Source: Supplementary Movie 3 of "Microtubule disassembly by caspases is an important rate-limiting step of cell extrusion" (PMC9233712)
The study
The authors film the single-layer epithelium on the back of the thorax (the notum) of living Drosophila pupae, where many cells die and are expelled from the layer (cell extrusion). They ask how caspases, the enzymes that carry out apoptosis, bring about extrusion, and which parts of the cytoskeleton are involved.

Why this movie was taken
It is part of the basic description of extrusion in the notum midline, in otherwise unperturbed tissue (pupae about 16 h after pupal formation). Single greyscale panel: utABD-GFP, the actin-binding domain of utrophin fused to GFP, expressed from the sqh promoter; brighter means more F-actin. Each frame is a local projection of confocal planes around the apical side of the cells, and the field includes an extruding cell. There are 181 frames; the interval is not stated for this movie, and the printed clock reads 00:00 in both the first and last frames, so it cannot be used for timing. Scale bar 5 µm.

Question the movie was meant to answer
Does the amount or distribution of F-actin in the extruding cell and its neighbours change during extrusion, and if so when and where?

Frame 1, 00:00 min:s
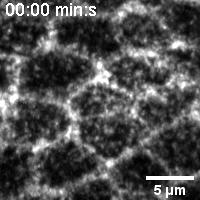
The notum epithelium is a single sheet of cells held together near their apical surface by E-cadherin junctions. Inside each cell, a belt of F-actin and myosin II lines these junctions, and a looser actin mesh spans the apical surface between them. Pulling by myosin is balanced between neighbours, so the sheet stays closed and under tension. When caspases commit a midline cell to die, its apical surface must shrink to nothing while its neighbours close over the gap. In other epithelia an actomyosin ring, built by the dying cell, its neighbours or both, closes like a purse string. The utABD-GFP reporter can show whether and when F-actin builds up here, but it reports neither myosin activity nor tension directly.

At the start the sheet is continuous, with F-actin outlining the cell borders unevenly and concentrating where several cells meet, most strongly at the upper vertex of the small central cell. Fainter puncta and short strands fill the apical surfaces, consistent with a medial mesh. The central cell shares a weak border with the cell below and has no complete, uniformly enriched ring. It is probably the extrusion candidate, but its small area alone cannot establish that, and bright vertices also occur elsewhere in the tissue.

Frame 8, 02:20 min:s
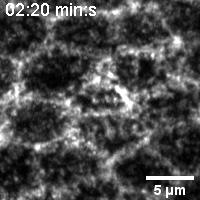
The central cell, or the neighbour across its upper-right border, is concentrating F-actin along that one junction, while the rest of its outline shows no comparable build-up. The border carries only scattered puncta at first; these join into patches by about 01:20, and by 02:00 to 02:20 they form a continuous thick bar. Meanwhile the F-actin cluster at the upper vertex loosens into smaller patches and a small loop. The left border is bright from 00:20 to 01:00 and again at 01:40, then weaker by 02:20, so cortical actin is turning over within tens of seconds.

Local Rho-driven actin assembly, or myosin gathering existing filaments, could build such a bar; utABD cannot separate these, nor tell which cell's cortex holds it. The apical surface looks slightly flatter, but shrinkage is too small to call extrusion. There is still no closed ring, so this may be an ordinary junctional actin pulse or an early, one-sided start. The clock does advance, by 20 s per frame, so it can be used for timing here.

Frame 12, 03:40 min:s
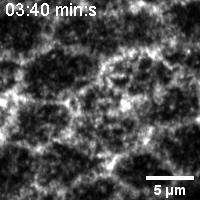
The F-actin bar on the central cell's upper-right border was transient. It links up with the cluster at the upper vertex by 02:40, then from 03:00 loses its upper part and leaves a compact patch at the right-hand vertex, which persists at 03:40. A faint border still spans the gap at 03:20, so the junction has not collapsed. Filaments there have probably disassembled, or been drawn toward the vertex by myosin; utABD cannot say which.

F-actin meanwhile gathers along the upper and left borders of the upper-right neighbour, forming a curved band by 03:00 to 03:40, with short strands in its apical mesh. The central cell's lower border breaks into puncta over the same period.

The central cell shows no clear apical shrinkage and no closed ring, though its blurred outline at 03:40 limits that judgement. This favours the earlier reading of an ordinary junctional actin pulse, lasting roughly a minute, over the start of a purse string, and similar remodelling next door suggests it is not specific to a dying cell.

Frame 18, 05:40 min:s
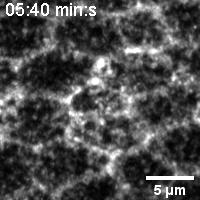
Junctional F-actin around the central cell is being redistributed, moving from its right end to its left, with no sign that the cell is being closed off. The patch at the right-hand vertex disperses by 04:20, leaving a thin, short border. F-actin then concentrates at the left vertex, extends up the upper-left border by 05:00, and by 05:20 forms a thick arc around the cell's left end. That arc is already thinner and broken at 05:40.

The upper-right neighbour does the same: its curved band is continuous at 05:00, then by 05:40 resolves into short bars above and compact clusters at its left side. Successive pulses of assembly and disassembly on different junctions fit this best, perhaps with myosin gathering filaments into clusters.

The central cell's medial mesh thins in its left half, so its outline is clearer than at 03:40, yet its apical area is about the same. The arc is the nearest thing so far to a partial ring, but its brief life argues against a sustained purse string.

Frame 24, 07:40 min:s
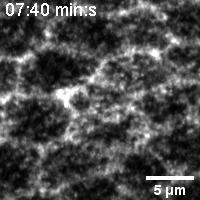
The central cell's left end is gaining F-actin again, this time gathering it into one vertex rather than around the whole outline. By 06:20 F-actin lines the upper-left border from the upper vertex to the left one and continues down the left side of the cell below. From 06:40 the upper vertex fades while the left vertex thickens into a wedge, largest at 07:20 to 07:40, that reaches in among the neighbouring cells. Part of it probably belongs to their cortex. Local assembly or myosin-driven gathering could both build it.

The right border carries its own bar from about 06:00 to 07:00, then loses it, while the upper-right neighbour's clusters give way to a smooth edge and apical mesh. Opposite ends were therefore enriched together for a time, but no closed ring formed.

The arc I called brief has recurred, so the left end is a repeated site of enrichment. The clear space there is smaller, but medial actin may be filling it; apical shrinkage remains unproven.

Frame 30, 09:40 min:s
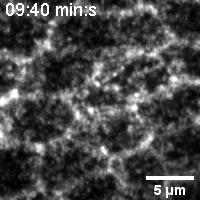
The central cell has dismantled its left-end F-actin focus, and the enrichment has moved to the opposite end without a ring closing. The wedge at the left vertex compacts by 08:20, then is largely lost within about 20 s, leaving only thin borders by 09:00. That speed suggests filament disassembly or release of a contractile cluster rather than slow dilution. From 09:00 F-actin instead builds at the right vertex, peaking around 09:20, and along the border with the cell below, where it forms a patchy band with a separate bright cluster.

At 09:00 F-actin traces most of the cell's outline, but unevenly, and by 09:40 the left end is diffuse again. The spindle-shaped apex keeps roughly its earlier length, so the smaller clear space at 07:40 was probably medial actin filling in, not constriction.

The cell below clears part of its medial mesh while a bar forms on its lower-right border. Such unsynchronised pulses across neighbours still fit ordinary turnover, with extrusion not yet evident.

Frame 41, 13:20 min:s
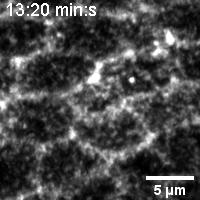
The central cell fills its apical surface with F-actin while the strongest junctional build-up shifts to its neighbours. From 10:20 to 11:20 its medial mesh thickens and blurs the border with the cell below, so apical area is hard to judge. By 12:00 the apex looks rounder, and at 12:40 F-actin gathers at its right vertex, then disperses by 13:20. That vertex now sits slightly closer to the left end, perhaps a first shortening, but the apex is also taller, so net constriction is not shown.

At the upper vertex, two clusters present at 12:00 join by 12:40 into a thick bar that persists at 13:20. It lies mainly between the upper-left and upper-right neighbours, so it cannot be part of a ring around the central cell. Local assembly or myosin-driven gathering could build it. The upper-right neighbour also keeps patches along its upper border from 10:20, longer than the roughly one-minute pulses seen earlier. Its isolated apical punctum appears at 13:00 and is still bright at 13:20; its origin is unknown.

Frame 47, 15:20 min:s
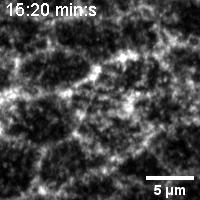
The central cell is concentrating F-actin at its right end, while its neighbours keep a long-lived junctional cable that still does not encircle it. From 14:00 scattered medial filaments thicken beside the right vertex. By 14:20 they gather into a cluster, which persists at 15:20, so it has lasted about a minute. Because it begins as a mesh inside the border, medial actin is probably coalescing there, by local assembly or myosin pulling.

The upper-right neighbour's patches fuse into a smooth bar along its upper border by 14:20 to 14:40, then break into clusters. The adjoining bar at the upper vertex persists but shortens. By 15:20 F-actin also links that vertex to the central cell's upper-left corner, a partial upper arc; the border with the cell below stays thin or blurred.

The right end has not moved further inward, which weakens the hint of shortening at 13:20. The isolated punctum fades within about 40 s, so it was a transient structure.

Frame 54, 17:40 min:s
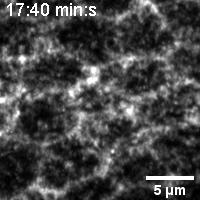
The central cell and its upper neighbours briefly join their junctional F-actin into one long cable, which then breaks down from the neighbour's side. By 16:00 a smooth band runs along the upper-right neighbour's upper border, through the upper vertex and around the central cell's blunt left end. It holds until about 16:40. The left arc then blurs, the neighbour's border thins to patches, and F-actin remains as a compact paired cluster at the upper vertex at 17:40. Much of the cable borders cells other than the central one, so it is probably a tissue-level, supracellular alignment rather than a purse string.

The right-end accumulation spreads around 16:00, then compacts again by 17:00 and persists, making this vertex, like the left end, a recurrent site of assembly or myosin-driven gathering. The cell below gathers its own cluster at its lower vertex by 17:00, which loosens by 17:40.

The distance between the central cell's ends is barely shorter, and its outline is blurred again, so apical constriction is still not shown.

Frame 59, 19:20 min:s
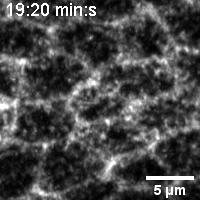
The central cell clears much of its medial F-actin and is outlined again, while its right-end focus loosens into a broad patch. The compact cluster there splits in two by 18:00, then spreads from 18:20 into a coarse mesh along the right border, suggesting relaxation or partial disassembly of a contractile focus.

At the upper vertex, F-actin redistributes along adjoining borders. It forms a bar by 18:20, lines the pointed right end of the upper-left neighbour at 18:40, then weakens there as a curved band reappears around the central cell's left end by 19:20. With the punctate lower border and right-hand patch, this band traces most of the outline, but unevenly and in a single frame, so it is not yet a sustained ring.

The cell below fills with medial actin around 18:20, then clears partly as its lower vertex brightens from 19:00 and a thick bar extends along its lower-right border. Its mesh may be feeding that junction, though local assembly is equally possible. The central apex is not constricted: at about 19 µm² it is, if anything, slightly larger than the 16 to 17 µm² typical before, as would fit a relaxing medial mesh.

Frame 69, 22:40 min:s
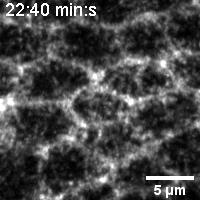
The central cell now carries F-actin around nearly its whole outline, but assembles it border by border rather than as one closing ring, and its apex stays wide. By 20:20 a continuous band runs from the upper vertex around the left end. By 21:00 it is concentrated in a thick bar on the upper-left border, much of it possibly in the neighbour's cortex. The coarse right-end mesh thins meanwhile, then a curved border appears there at 21:40 and sharpens into a two-part bar at 22:00, so medial filaments may have been incorporated into that junction, or new ones assembled there.

At 21:40 to 22:00 the outline is the most complete so far, yet uneven, with a thin lower border. By 22:40 the right bar is gone, leaving a focus at the upper-right vertex. The apex measures close to 20 µm², its largest yet, with its medial mesh at its sparsest, little brighter than its neighbours'. This near-ring was therefore not constricting; the apex may instead have relaxed as medial actin thinned, although the whole sheet shifts by about 0.5 µm around this time and could alter the view slightly.

The upper-right neighbour also holds a compact focus at its far upper corner from 21:40, and an actin strand crosses its apex at 22:00, so remodelling remains shared.

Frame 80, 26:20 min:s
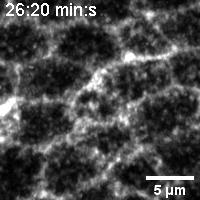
The central cell rebuilds an F-actin outline and loses it again, while the stronger and longer-lived enrichment stays along its upper neighbours. By 23:20 F-actin compacts into a thick focus at the upper vertex, and the upper-right focus on the central cell disperses. At 24:00 thin left and right borders complete a weak outline, but from 24:40 medial patches blur it. By 26:20 the border with the upper-right neighbour is hard to trace; low junctional F-actin and overlapping medial mesh could both explain this, so it does not show junction loss.

The upper-vertex focus loosens after 24:40 and spreads along the adjoining borders, while patches on the upper-right neighbour's upper border merge into a smooth band by 25:40. A new compact focus tops that band at 26:20, from local assembly or myosin-driven gathering. This supracellular cable resembles the one at 16:00, so the alignment recurs and still does not encircle the central cell.

The apex remains open; with its upper-right edge blurred, any small constriction cannot be judged.

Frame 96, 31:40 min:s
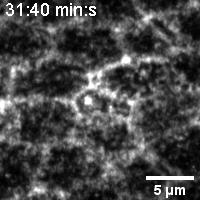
The central cell is building up F-actin across its apical surface, to a level its neighbours do not share, but still without a closing ring. Its medial mesh rises from about 1.4 times the neighbours' brightness at 27:00 to about 1.8 times by 31:00, mostly as coarse mesh. Assembly, or myosin-driven gathering across the apex, could do this; it may be the first difference that belongs to this cell, though weaker medial pulses came and went earlier. A small medial spot at 29:00 gives way to coarse mesh by 30:00. By 31:40 a much brighter focus sits inside its left half, clear of the borders, probably a brief medial actin pulse, though an endocytic or other actin structure is possible. Its upper-right border is visible again as linked patches, confirming that the blur at 26:20 was not junction loss.

F-actin curls around the upper-right neighbour's left end at 28:00, then condenses into a two-lobed focus by 29:00. This elongates by 30:40 and opens into a small loop by 31:40, consistent with gathering followed by partial release.

A bar also lines the central cell's right-hand border, continuing beside the cell below. A strand now crosses its right half; if it is medial, apical length is unchanged, but if it is a border, the apex has shortened. One frame cannot decide.

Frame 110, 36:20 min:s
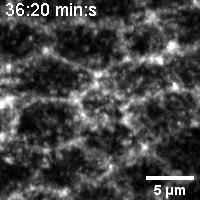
The central cell keeps its enriched medial F-actin as a coarse apical mesh, and both of its ends may now be moving inward. The compact focus is gone by 32:00, as expected of a short actin pulse, though an endocytic structure remains possible. At 32:20 the right vertex is still in its earlier place, so the strand seen at 31:40 was medial and not a new border. The mesh peaks around 33:00, near 1.9 times the neighbours' level, and stays well above them at 36:20.

The upper vertex gathers F-actin into a thick wedge by 34:00 to 34:40 while the central cell's left half clears, then shrinks to two small clusters by 36:20. The neighbour's cable fragments, leaving its strongest patches toward the far end.

The ends are about 5.8 µm apart at 32:00 to 33:00 but only about 5 µm from 35:00. The left end has advanced at least as much as the right, where the right-hand neighbour's thickened tip points inward at 36:20. Apical area falls only slightly, from about 16 to 15 µm², so this is the best hint of apical constriction so far, not proof. No closed ring accompanies it.

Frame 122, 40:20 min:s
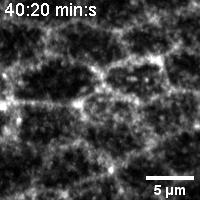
The central cell reassembles F-actin along its upper side, and its ends relax apart only partly. The right-hand neighbour's thickened tip breaks up by 37:00 to 37:40. The ends, closest at about 4.7 µm around 37:00 to 38:00, are about 5.2 µm apart by 39:40 to 40:20, mostly because the right end moves back out; they do not recover the 5.8 µm of 32:00. Apical area stays near 14 to 15 µm², so this is a partly reversible shortening, as a contractile pulse might give, and not yet clear constriction.

F-actin at the upper vertex compacts by 37:40, swells into a wedge against the central cell at 38:20, then gives way by 39:00 to an arc along its upper borders. Filaments may be spreading from the focus, or new ones assembling along the junction. With a focus at the left vertex and a patchy lower border, the arc nearly outlines the cell at 39:40, but the right end stays diffuse and the lower border blurs again by 40:20.

The upper-right neighbour meanwhile thins its medial mesh and rebuilds its upper-border cable, strongest at the far corner, so the supracellular alignment has recurred. Medial F-actin still fills the central apex, well above its neighbours' level, with no closing ring.

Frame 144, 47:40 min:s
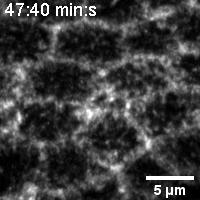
The central cell is now constricting its apical surface, the first sustained sign of extrusion in this movie. Its area falls from about 14 µm² at 40:00 to 11 to 12 at 41:00 and 8 to 9 by 44:00, then holds near 8 to 47:40. At first it loses height, from about 3 to 2.6 µm, as its lower border moves up; its ends then close from about 5.2 µm at 41:00 to 4.3 at 44:00 and 4.1 at 47:00. The cell below takes up freed space, and its right border is straight from 46:20, perhaps pulled taut. The short border shared by the two upper neighbours lengthens, from about 1 to nearly 2 µm, as the dying cell withdraws from between them.

This loss begins with no closed F-actin ring. F-actin fills the apex as a dense mesh, nearly twice as bright as the neighbours', and lies along the upper-right border by 42:40. A thick bar at 44:00 sits mainly between the upper neighbours. F-actin then gathers into foci at both ends, and by 47:40 patches surround a small clear space, without continuity along the lower side. Medial contraction, loss of internal support or pushing neighbours could drive this phase; F-actin alone cannot choose. The dense mesh blurs the lower border, so onset is uncertain by about a minute.

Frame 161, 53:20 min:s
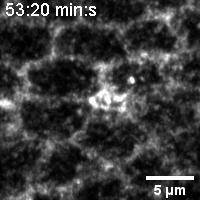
The central cell goes on extruding: F-actin now closes into a ring around its already reduced apex, which then shrinks and brightens. At 48:40 to 49:40 the cell still has a patchy outline a little over 4 µm long, with a thin lower border. By 50:40 to 51:20 F-actin encircles a clear apical space, thickest at the left end. That space narrows by 52:20, and by 53:20 a much brighter, lobed structure about 4 by 2 µm encloses only small gaps. The enclosed apical area falls from about 7 µm² at 49:00 to about 3 at 53:00.

Ring F-actin exceeds that of other junctions by about 1.4 times at 49:00, 1.6 at 51:00 and 1.9 at 53:00, rising fastest after 52:20, so F-actin intensifies after constriction began. Assembly at the junctions, myosin-driven compaction, or crowding of existing cortex could contribute; neighbours' cortex may be included. The border between the two left-hand neighbours is straight where it meets the ring at 50:40 to 51:20, perhaps under pull, and from about 52:00 short F-actin streaks reach from the ring into the upper part of the cell below. The bright punctum in the upper-right neighbour, present at 53:00 and 53:20, is unexplained.

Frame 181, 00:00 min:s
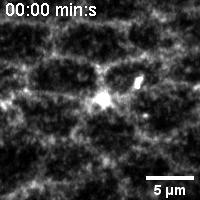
The central cell finishes closing its apex: its F-actin ring collapses into a dense plug, and its neighbours now converge on one point. The clock has rolled over, so this is 60:00. Small gaps remain inside the ring at 54:20, are almost filled by 55:40 to 56:40, and are gone by 57:40. The structure meanwhile shortens from about 4 to 2 µm, mostly by its right end retracting. Surrounding cells occupy that space, with diffuse F-actin where they meet. The border shared by the two upper neighbours has grown to about 2.5 µm and runs straight into the plug, probably under pull.

Myosin-driven closure would concentrate existing filaments, and new assembly may add to them; the saturated signal hides how much each contributes. Some of this F-actin probably belongs to neighbours sealing the gap. Apical closure is shown, but the cell body's basal exit is not.

The ring therefore came late, about ten minutes after constriction had begun, unlike the earlier scattered pulses. From 59:20 bright puncta appear beside the plug in the upper-right neighbour, and at 60:00 an elongated body lies farther inside that cell, with another spot in the right-hand neighbour. They come and go between frames and their origin is unknown.

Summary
The notum epithelium stays closed because each cell's cortical actomyosin pulls on junctions shared with its neighbours, so a dying cell can leave only if the neighbours close over its shrinking apex. For about the first 39 min (the printed clock advances 20 s per frame), the central cell kept its apex open, mostly between 14 and 20 µm², widest at 21:00 to 24:00 when its medial mesh was sparsest. F-actin came and went on its borders, vertices and medial mesh, often within a minute or so. Its neighbours did the same, and a cable formed repeatedly along the upper-right neighbour (about 16:00, 25:40 and 39:40). From about 29:00, however, the central cell kept a denser medial mesh than its neighbours, and from 35:00 its ends stood somewhat closer together.

Sustained constriction began at about 40:00 to 41:00: the area fell from about 14 to 8 to 9 µm² by 44:00, before any closed ring. A ring surrounded the apex by 50:40 to 51:20, then brightened and narrowed by 53:20. The gaps inside closed by 57:40, leaving a dense plug about 2 µm across at 60:00, where the neighbours met. The closure thus took a little under 20 min, near the 20 to 30 min reported for notum extrusions (PMC10323232). Caspase activity, myosin and basal exit were not visible.

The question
Yes: F-actin changes in both amount and distribution, in two steps. First, medial F-actin in the extruding cell rises relative to its neighbours, from about 1.1 to 1.2 times at 21:00 to 25:00 to 1.6 to 1.9 times from 31:00 onward, some 10 min before constriction. Second, a ring forms around the shrunken apex from about 50:40, strongly intensified by 53:20 and collapsed into a plug between 54:20 and 60:00. Earlier partial outlines, such as that at 21:40 to 22:00, dissolved without constriction and resembled pulses in neighbours. The neighbours show no comparable lasting rise, apart from F-actin at their contact with the closing apex.

The answer is clear for the timing and place of the ring, less so for the medial step, because the mesh fluctuated before and the whole field dims by about a third. Crowding may add to brightness, the plug saturates, and adjoining cortices cannot be separated. This is one cell.

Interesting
Constriction starts about 10 min before the ring is complete. Something other than a purse string may begin it, such as medial contractility, loss of internal support (perhaps microtubules) or neighbours pushing in. I am fairly sure of the order and unsure of the cause. Imaging E-cadherin, myosin and microtubules in many extrusions, then perturbing each, would test this.

The lasting medial enrichment could be an early mark of the dying cell, drive its constriction, or be one more fluctuation that happened to last. It is measured in one cell, so its link to extrusion is only moderately likely. Comparing medial F-actin in extruding and non-extruding cells, aligned to a caspase reporter, would decide.

Bright bodies appear briefly in the upper-right neighbour at 13:00, 53:00 and from 59:20, and at 58:00 to 60:00 in the right-hand one; the last is about 1.5 µm long. They could be engulfed debris, actin-coated vesicles, or objects above or below the sheet flattened by the projection. The first came long before the extrusion, so at least some are probably unrelated to it. Unprojected stacks, endosomal markers and a label restricted to the dying cell would distinguish these.

